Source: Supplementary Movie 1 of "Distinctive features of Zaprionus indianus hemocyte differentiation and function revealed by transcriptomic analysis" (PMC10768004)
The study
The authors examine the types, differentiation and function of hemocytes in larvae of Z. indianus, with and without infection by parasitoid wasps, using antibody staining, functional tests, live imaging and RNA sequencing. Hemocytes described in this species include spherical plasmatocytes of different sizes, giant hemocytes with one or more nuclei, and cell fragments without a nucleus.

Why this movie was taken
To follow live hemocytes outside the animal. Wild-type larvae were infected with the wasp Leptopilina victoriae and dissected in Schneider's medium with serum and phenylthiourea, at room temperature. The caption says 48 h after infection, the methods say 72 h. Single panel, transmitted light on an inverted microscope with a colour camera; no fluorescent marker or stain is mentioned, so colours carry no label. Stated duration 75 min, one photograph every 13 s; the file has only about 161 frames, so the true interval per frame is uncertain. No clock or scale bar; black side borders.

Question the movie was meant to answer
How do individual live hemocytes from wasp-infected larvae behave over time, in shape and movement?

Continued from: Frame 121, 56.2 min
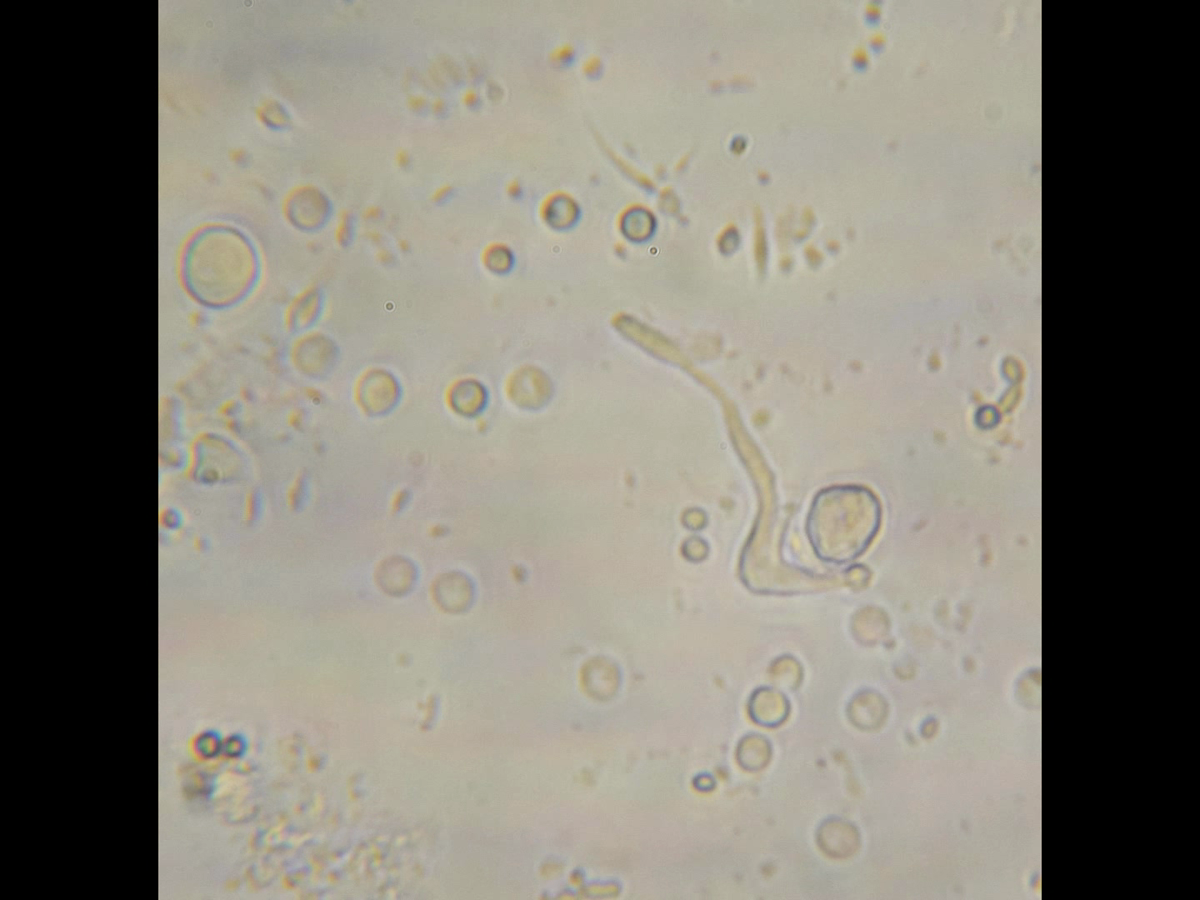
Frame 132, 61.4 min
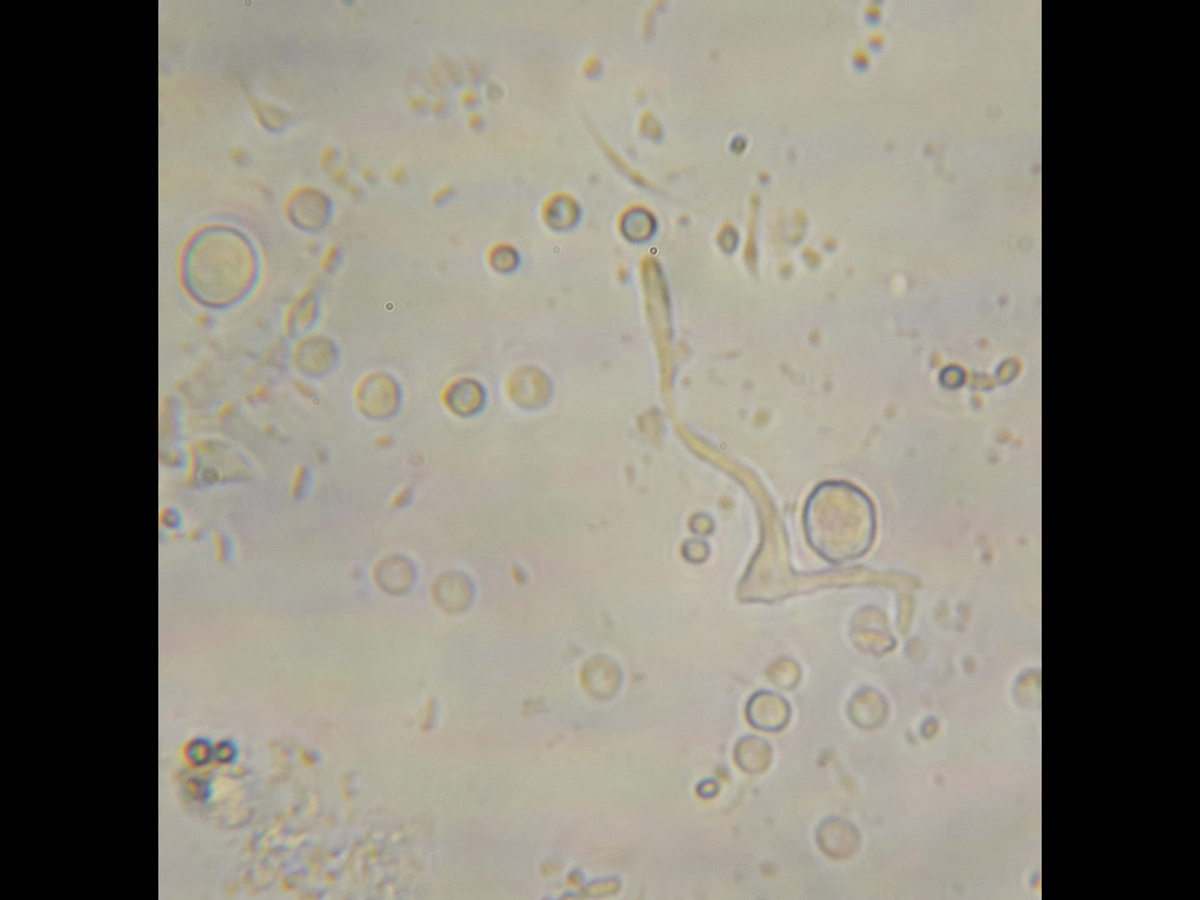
The granular giant hemocyte lengthens at both ends while its body stays near the same place. Its lower knob opens by 57.2 min into a pale, bent process, so it was probably a folded process seen end-on rather than a bleb. This process reaches down across the neighbouring round cell by 58-60 min, changing its fold several times, and by 61.4 lies beside it; that cell shows a new dark, uneven lower edge, perhaps from lingering overlap. The upper arm thins to a neck below its club, then the outer part swings upright between 60.5 and 61.4 min. Cytoplasm has probably collected in the club, with the neck as a flexible hinge, while the pointed base may anchor the cell.

A granular body appears against the arm at 58.1 min, then lies beside it. It could be a shed fragment, but drifting debris is equally possible because no pinching-off is visible.

The smoother giant passes through a pear shape, then rounds up, still separate. The teardrop hemocyte flattens into a wedge; spreading or turning would explain this.

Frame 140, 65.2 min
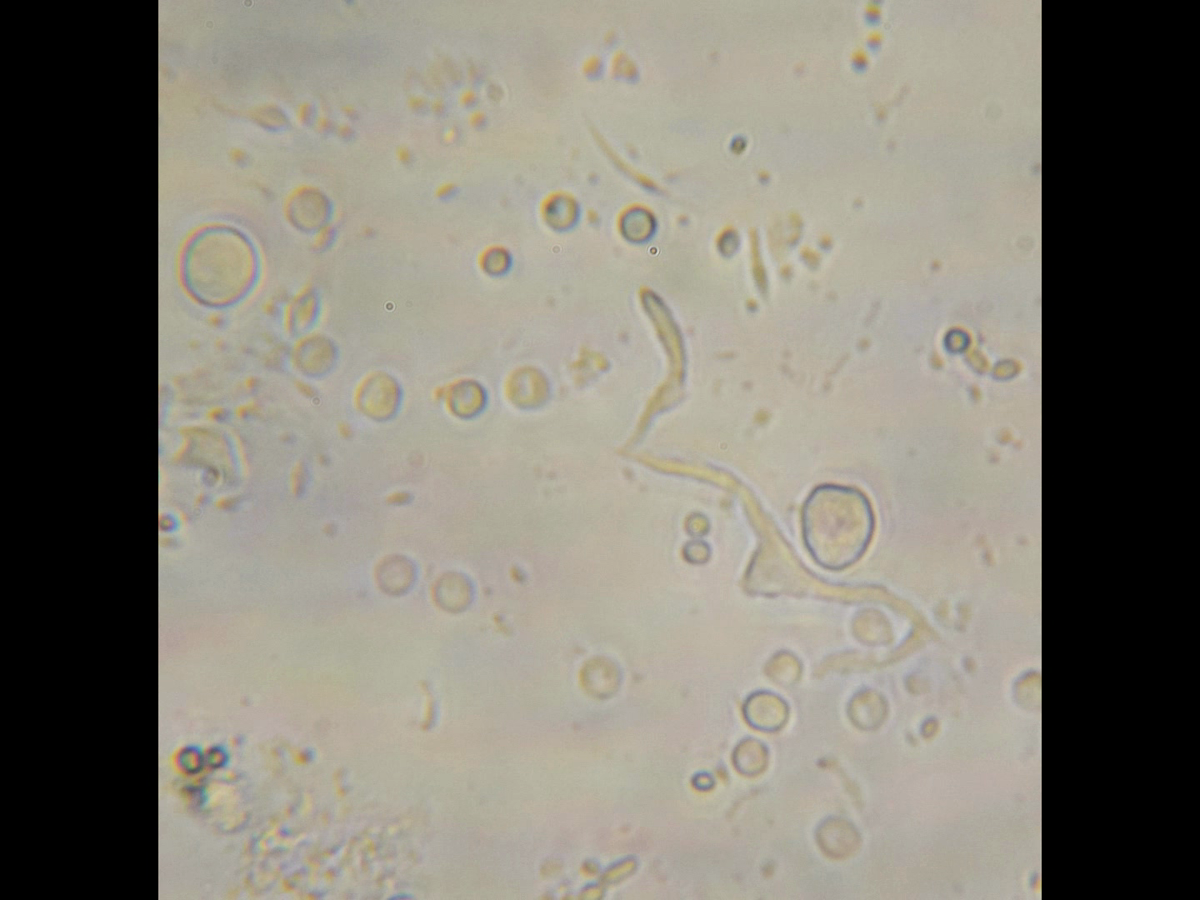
The granular giant hemocyte folds its upper arm at the thin neck, which works as a hinge. The gentle bend sharpens into a pointed Z while its vertex moves away from the smoother giant, and the club bows and its tip drops back from the round cell it had approached. Uneven cortical contraction, or flow buckling a slender arm, could do this. By 65.2 min the hinge is very thin and pale: a plausible place to shed an anucleate fragment, but no clear break is visible, and the neck may just be out of focus.

At the other end, the lower process slants downward and its folded tip sweeps beneath the adjacent round cell, forming a hook. That cell's dark lower edge disappears, supporting temporary overlap rather than damage. The triangular base stays nearly fixed, consistent with an anchor.

The granular body beside the arm moves off independently toward the round cells, so it was not firmly attached, though its origin remains unknown. The smoother giant stays separate, changing only its contour.

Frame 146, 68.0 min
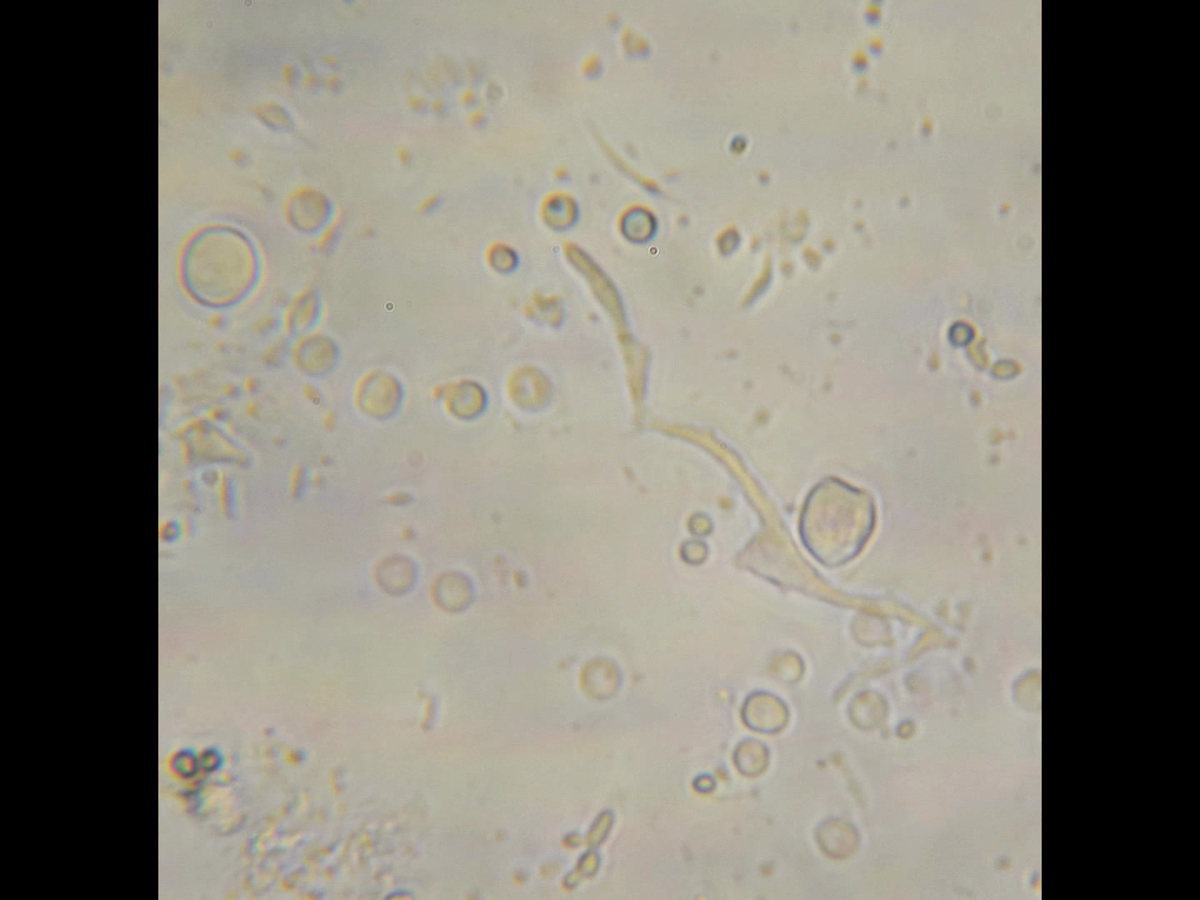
The granular giant hemocyte partly unfolds its upper arm. The sharp Z opens at the thin hinge, most clearly by 66.1 and again by 68.0 min, carrying the club's tip close to the upper round cells. The segments on both sides move as one chain with a small pointed spur at the joint, so the hinge is probably still continuous; no fragment has been shed. The club now has a thin, dark-edged step between its rod and an angular flap, perhaps a second bend or uneven cytoplasm. A slackening cortex could let the arm straighten, but slow flow could also swing it.

The base flattens and its point slides toward the two small cells, so it is a less fixed anchor than I suggested. The lower process tightens and its hook thins, consistent with tension along the cell. The smoother giant becomes angular but stays separate.

The wedge-shaped hemocyte draws out a point on one side as its lower edge lifts clear of the fixed speck it had covered.

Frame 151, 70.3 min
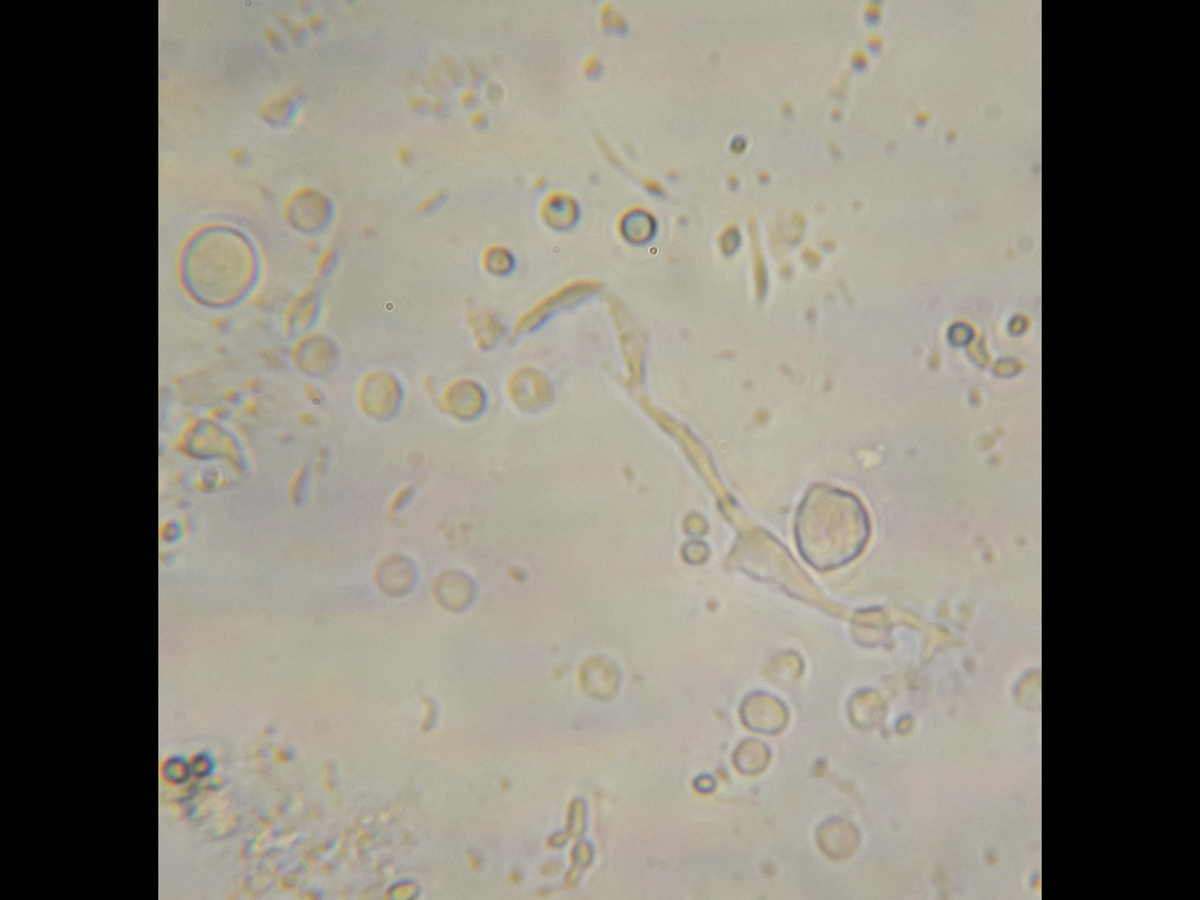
The granular giant hemocyte folds its upper arm at a new place while its old hinge opens. Between 68.4 and 68.9 min the club swings over into a hook, then curls more tightly and by 70.3 min kinks sharply at a thin, pale apex, roughly where I had noted a step. Meanwhile the segments on either side of the old hinge come nearly into line, keeping the small spur. A slender arm with several weak points, bent by uneven cortical contraction or by flow, would behave this way. No segment separates, so no fragment has been shed.

The club's tip reaches the drifting granular body by 68.9 min, is clear of it at 69.8 and nearly meets it again at 70.3, without sign of capture. Nearer the body, the arm narrows to a dark-edged neck, and the base becomes more compact, perhaps as cytoplasm is redistributed. The folded limb of the lower process blurs almost out of sight by 70.3 min, but the stub at its fold stays sharp, so it has more likely left focus than retracted.

The smoother giant stays separate. The wedge-shaped hemocyte bends its point into a curved tail; turning or active bending could explain this.

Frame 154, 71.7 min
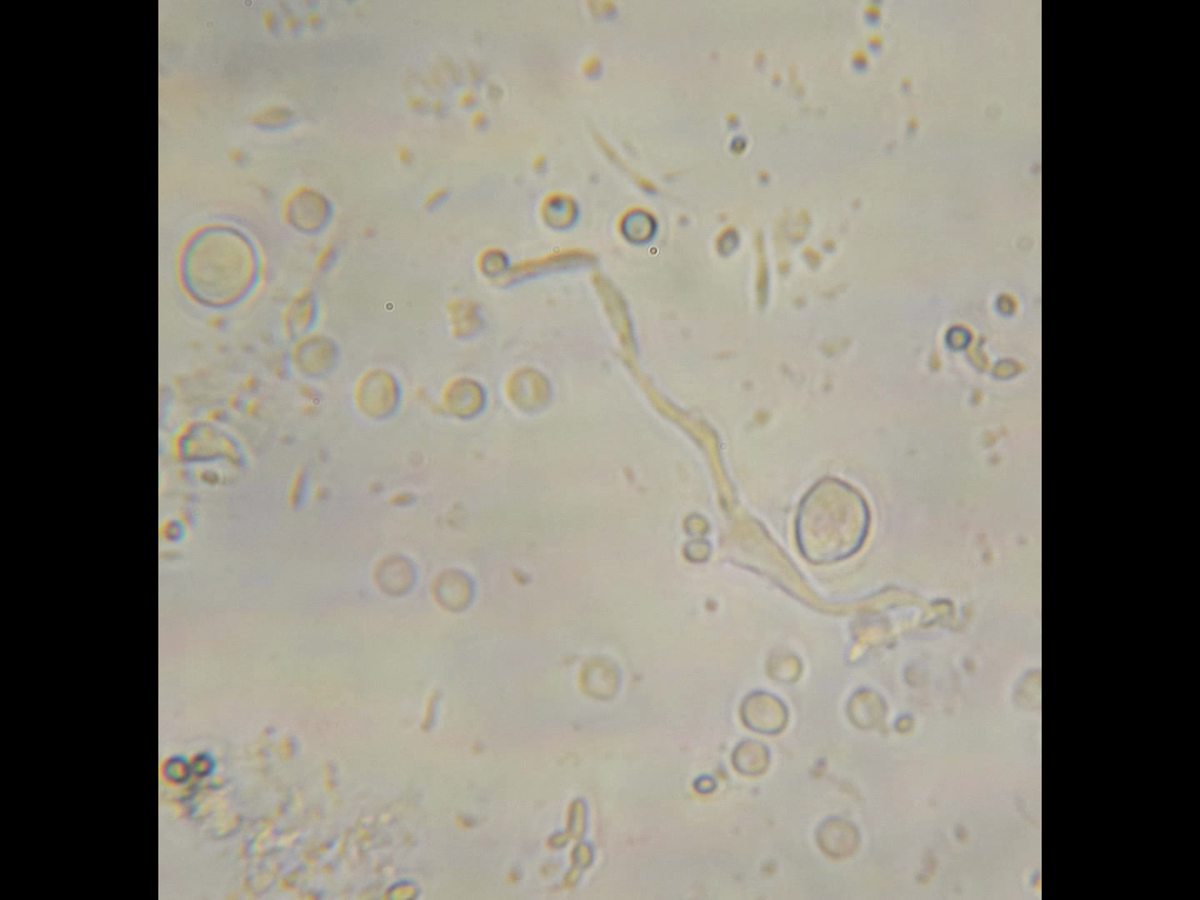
The granular giant hemocyte keeps its upper arm loose and flexible while a new S-shaped bend forms nearer the body. Its club swings up to the small round cell at 70.8 min, falls away at 71.2 and meets or overlaps it again at 71.7. That cell barely moves, so the repeated contact looks like a free segment rocking, perhaps in slow flow, rather than capture. Between the old hinge and the body, the arm bows progressively and its dark-edged neck becomes less distinct; local cortical contraction or compression along the arm could cause this. The apex by the club is very pale, but the segments still move together, so shedding is not shown.

The lower process arches over the adjacent round cell. Its folded-back limb is visible again from 70.8 min, swings up toward that cell at 71.2 and overlaps it by 71.7, so the earlier blurring was a matter of focus rather than full retraction.

The smoother giant remains separate. The wedge-shaped hemocyte loses its curved tail and becomes half-moon-shaped, through turning or retraction.

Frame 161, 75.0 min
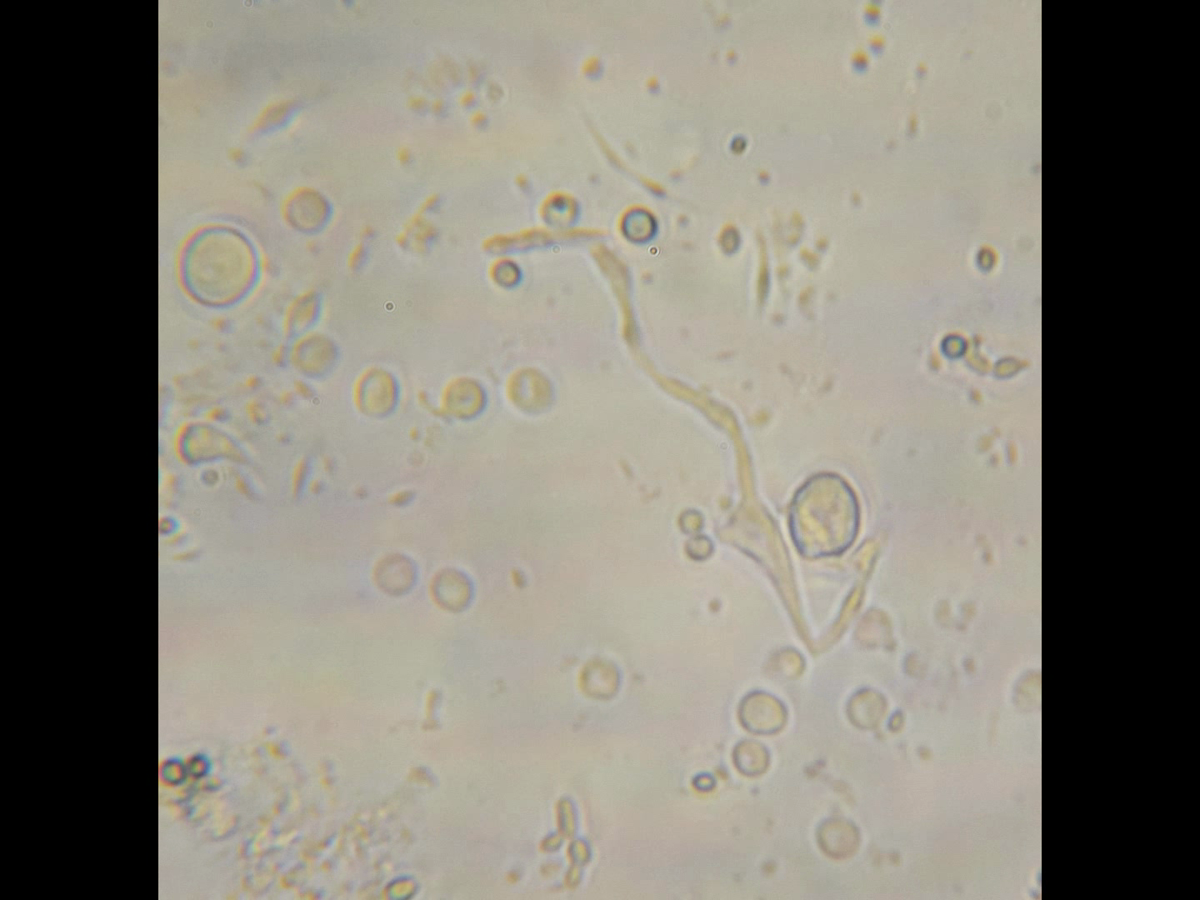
The granular giant hemocyte swings its lower process up around the underside of its smoother neighbour, ending the movie half-curled around it again. By 72.7 min the process has lifted off the adjacent round cell, exposing the pale limb folded at its end. The limb bunches into a granular tip at 73.1, flips out as a pale strand alongside the smoother giant at 73.6, and by 74.1 crosses that cell's outline. The bend then sharpens into a V as its vertex moves away from that giant, probably through contraction and redistribution of cytoplasm.

The smoother giant shows coarse, bright internal patches from 74.1 min, starting exactly where the strand crosses its edge, and at 75.0 a pale line still runs from the process tip to that edge. The patches are therefore probably the strand lying over or under the cell; transfer or fusion is not shown, since the outline persists.

The club swings past the small round cell without carrying it along and comes to lie against the next round cell. The small cell jumps about half its diameter away between 73.6 and 74.1 min, perhaps nudged, although it had wandered as far earlier. The pale hinge still moves with the arm, so no shedding is visible. The half-moon hemocyte regains its taper, favouring turning over lasting retraction. Most round cells remain unspread to the end.

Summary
Hemocytes are circulating immune cells that can change shape when actin-driven protrusion and actomyosin contraction act on an adhesive surface; neither protein is labelled here. One of three giant-sized cells did most of the work. It moved toward small neighbours at 1.9 min, reversed by 6.6, and became a two-tipped spindle by 17.3-19.7. From 27.7 it curled around its smoother neighbour, wrapping about two thirds of it by 38-40 min, then released it around 52. It ended as a slender, jointed filament, roughly seven times its starting length along the contour, with its lower arm again under the neighbour at 75.0 and its end strand crossing that cell's outline. Probably a central body held loosely while both ends extended, folded and retracted, though slow flow may have swung the arms. The neighbour kept its own outline, so fusion and engulfment are unsupported. The third giant-sized cell, a sphere, and most round, presumed plasmatocytes stayed unspread, while two stacked cells slid apart.

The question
The movie answers this partly. Live hemocytes behave very differently in the same medium: one giant cell repeatedly changes polarity, stretches, curls and probes (1.9, 19.7, 48.3, 61.4 and 75.0 min), its giant neighbour only changes contour, and most round cells barely move. The teardrop-shaped cell advances from about 27 to 50 min, its front passing over and beyond a fixed speck, but crawling cannot be separated from drift and turning. Extension and bending are clear; directed migration, fusion, division and completed fragment shedding are not shown. Cell identity is inferred from size and shape, one giant dominates the evidence, no uninfected control is shown, and the uncertain frame interval makes speeds unreliable.

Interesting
First, the active giant turns from an ovoid into a spindle and then a jointed filament, with thick segments separated by thin, pale hinges (61.4-75.0 min). It comes to resemble the nematocytes described in *Z. indianus*, large fusiform hemocytes with one nucleus and long actin-filled projections (PMC4479215). In *Drosophila falleni* and *D. phalerata*, live imaging caught such a projection pinching off its nucleated cell, the proposed origin of motile anucleate hemocytes (PMC5687758). The hinges could be sites for that, but here the likeness is only in shape and no break is seen. Membrane and DNA dyes, longer imaging and microtubule or actin inhibitors would test it.

Second, this giant curls around the same neighbour twice without fusing. It could be contact guidance or an abortive encapsulation-like response; chance folding or flow is also possible, so confidence is low. Inert beads of similar size in still medium, with labelled membranes and integrins, would help.

Third, a branched chain of oval bodies lies near the lower round cells at 75.0 min, and a similar short chain sits beside a small dark-edged cell. They resemble budding yeast, perhaps released from the gut during dissection, and could stimulate hemocytes. This is very uncertain; a chitin stain, culture and sterile larvae would test it.

